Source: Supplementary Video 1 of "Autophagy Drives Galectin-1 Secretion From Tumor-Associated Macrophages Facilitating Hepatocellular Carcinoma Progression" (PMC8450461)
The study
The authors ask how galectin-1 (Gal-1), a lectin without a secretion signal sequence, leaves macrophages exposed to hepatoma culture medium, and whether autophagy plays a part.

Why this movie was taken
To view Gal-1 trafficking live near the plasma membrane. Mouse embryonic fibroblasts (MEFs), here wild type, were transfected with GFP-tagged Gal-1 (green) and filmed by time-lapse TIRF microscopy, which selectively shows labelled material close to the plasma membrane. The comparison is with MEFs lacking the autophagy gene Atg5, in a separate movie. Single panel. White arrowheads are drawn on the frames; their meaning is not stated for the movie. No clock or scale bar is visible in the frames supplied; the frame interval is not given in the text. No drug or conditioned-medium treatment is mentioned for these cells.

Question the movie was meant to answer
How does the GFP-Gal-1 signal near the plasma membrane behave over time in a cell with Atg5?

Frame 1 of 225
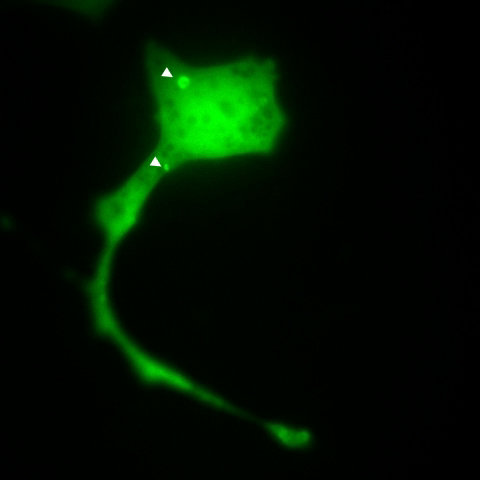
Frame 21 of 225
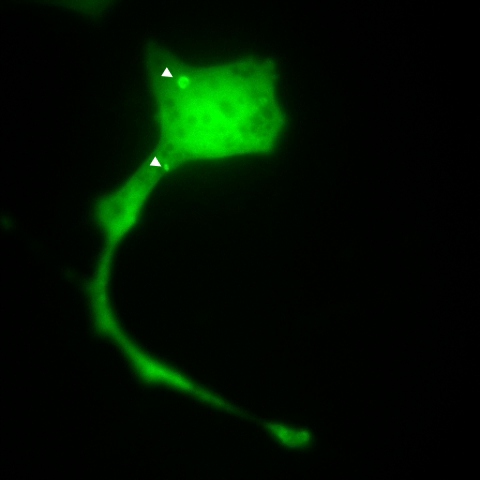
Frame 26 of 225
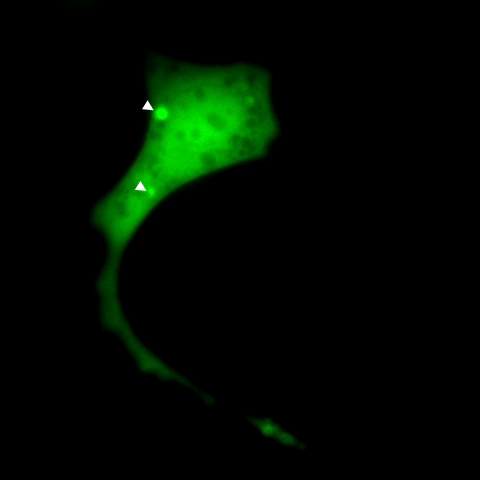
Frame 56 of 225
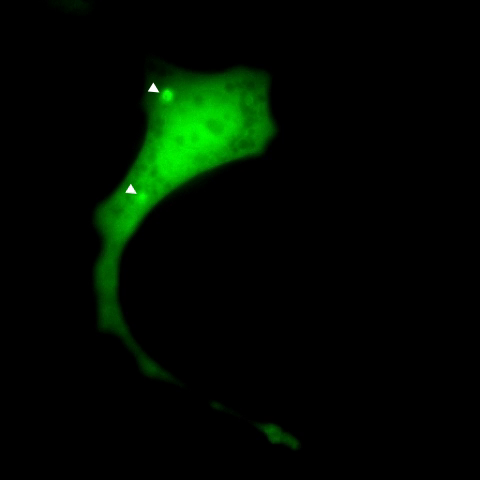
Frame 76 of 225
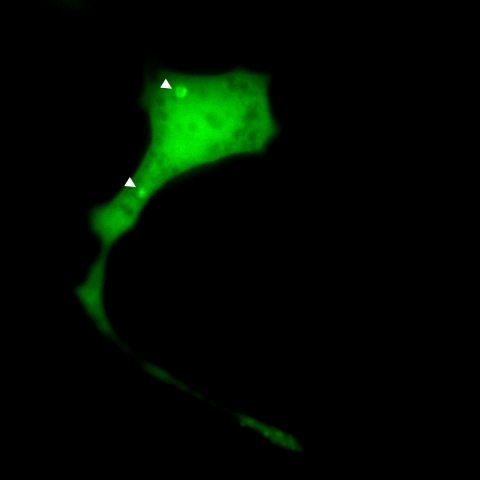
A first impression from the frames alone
The central dark organelles may be nucleoli, so the signal may come from deep in the cell. Seen: an oval and two smaller round dark areas keep nearly the same arrangement from frames 1 to 76 and move together. The oval and at least one small one can still be followed to about frame 151, with slight rotation, while dark vacuoles near the margin rearrange. Known: nucleoli often appear as dark inclusions when a small GFP fusion also fills the nucleus, and galectin-1 can be nuclear. Inference: the shared movement fits nucleoli in one nucleus better than independent vacuoles, as my earlier notes assumed. If so, illumination reaches well above the plasma membrane. The halo beyond the cell edge late in the movie points the same way. The marked bodies could then be deep, and their dimming would not report distance from the membrane. Their movement relative to this group would be movement relative to the nucleus.

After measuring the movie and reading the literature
Dark trio resembles nucleoli; imaging depth is untested
In one of the two cells filmed, three dark spots in the middle of the cell move and turn together as nucleoli in one nucleus would, which suggests, without proving it, that a movie described as showing only material near the cell surface also shows light from deeper inside.

Two tests would settle this, and neither can be run on the files: a DNA or nucleolar stain, and a scan of the illumination angle. What follows is therefore about one wild-type cell, with nuclear identity and imaging depth inferred.

True total internal reflection lights about the bottom 200 nm of a cell, so nucleoli should be hidden. The first reader saw three dark areas resembling nucleoli in a movie described as TIRF.

The dark areas are real, in 1 of 2 cells filmed. The file is nine stills, each held for 25 frames. All three spots were located in 7 of the 8 stills up to frame 176, with some imprecise fits; the outer pair stays 32-36 px apart. Usable rigid fits leave 0.3 to 1.5 px. The group travels up to about 22 px and turns 20-25 degrees without following the cell outline. Right-margin vacuoles match the frame-26 pattern less well (0.46-0.63 against 0.67-0.91 up to frame 101), but later the trio match falls to the null level.

Persistence alone does not identify nucleoli. Vacuoles in the Atg5-/- cell hold their arrangement too, and its centre persists from still to still without showing a trio. The better arguments are rotation as a unit, the oval shape, the central position and shallow relative darkness: 13-15% against 20-34% for six other dark areas in the same still. That contrast test is not clean, because absolute deficits overlap and Video 2 vacuoles measured on the same ring are only 11-16% darker. No nuclear border is visible. I put nucleoli at 0.70, clustered vacuoles at 0.25.

Evidence for depth is indirect. The dome of brightness fits light collected from thick cytoplasm. Brightness rises as the wild-type body shrinks, but it also rises when area is flat, and in the control the sum follows area, as a thin layer would give. The halo depends on scaling and saturation. If the trio are nucleoli, deeper light follows; otherwise depth is open.

The paper describes evanescent-field imaging of vesicles; in the passages and figures I read it gives no angle or depth and does not mention the dark areas. Figure 2H labels times with a minute sign while its legend says seconds. The nearest paper opened places galectin-1 in the nucleus without clear nucleolar accumulation, so the biology is ordinary. What is left is a caution for this one movie: until it is checked, dimming or movement of the marked bodies should not be read as distance from, or travel along, the plasma membrane.

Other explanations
1. Three vacuoles or lipid droplets held together in a crowded perinuclear zone: 0.25. For: Video 2 vacuoles persist together; absolute deficits are similar, and relative ones too on one ring. Against: shared rotation not following the outline, oval large member, central position. No stain was available to decide.

2. True shallow TIRF with the trio as adhesion gaps or ventral membrane lifts: 0.05. For: the Video 2 brightness sum follows area. Against: the trio turns as a unit and lies in a central dome.

3. Held frames, compression or drift creating the trio: <0.02. It survives still changes with real translation and rotation.

4. For the halo and late brightening alone: rescaling, saturation or defocus, about 0.5. Pixels >=250 rise from 83 to 2,060 between frames 76 and 151, and brightness rises without area change at 101-126.

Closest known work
Nearest, PMC10926643 (opened at passages): in U2OS cells galectin-1, -3, -7 and -8 are in cytosol and nucleus with no clear-cut accumulation in nucleoli. Same: nuclear Gal-1 not enriched in nucleoli. Differs: fixed cells, immunostaining, no TIRF. Left as new: only the caution that this one WT movie may show a nucleus and so deeper light.

PMC2843706 (opened at passages): soluble EGFP is equal in nucleoplasm and cytoplasm; EGFP-LC3 is enriched about 1.8-fold in the nucleus. Differs: LC3, confocal.

PMC6679011 (opened at passages): GFP probes can enter nucleoli, so nucleoli need not be fully dark. Differs: no galectin or TIRF.

PMC6879204 (opened at passages): nucleoli of one nucleus usually move independently unless about to fuse. This counts somewhat against rigidity as a hallmark of nucleoli; I did not compare scales of motion.

PMC4285862 (opened at passages): the evanescent field lights about <200 nm at the cell base.

The searches I ran returned no paper re-reading this movie; the last was refused, and one on nuclear rotation gave no relevant hit.

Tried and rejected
- Coarse tracker mis-tracked at 76, 151 and 201; a check replaced it but hits box edges in four stills.
- Persistence as proof of nucleoli: rejected, Video 2 vacuoles and centre persist too.
- Absolute darkness as discriminator: rejected, overlapping values; relative darkness depends on ring and cell.
- Constant summed brightness as proof of depth: rejected, fails at 101-126 and in Video 2.
- Halo as proof of depth: downgraded, scaling and clipping vary.
- Nuclear outline: none seen.
- Trio in Video 2: not found; a nucleus there is not excluded.
- Not runnable: DNA or nucleolar stain, angle scan, paired widefield.

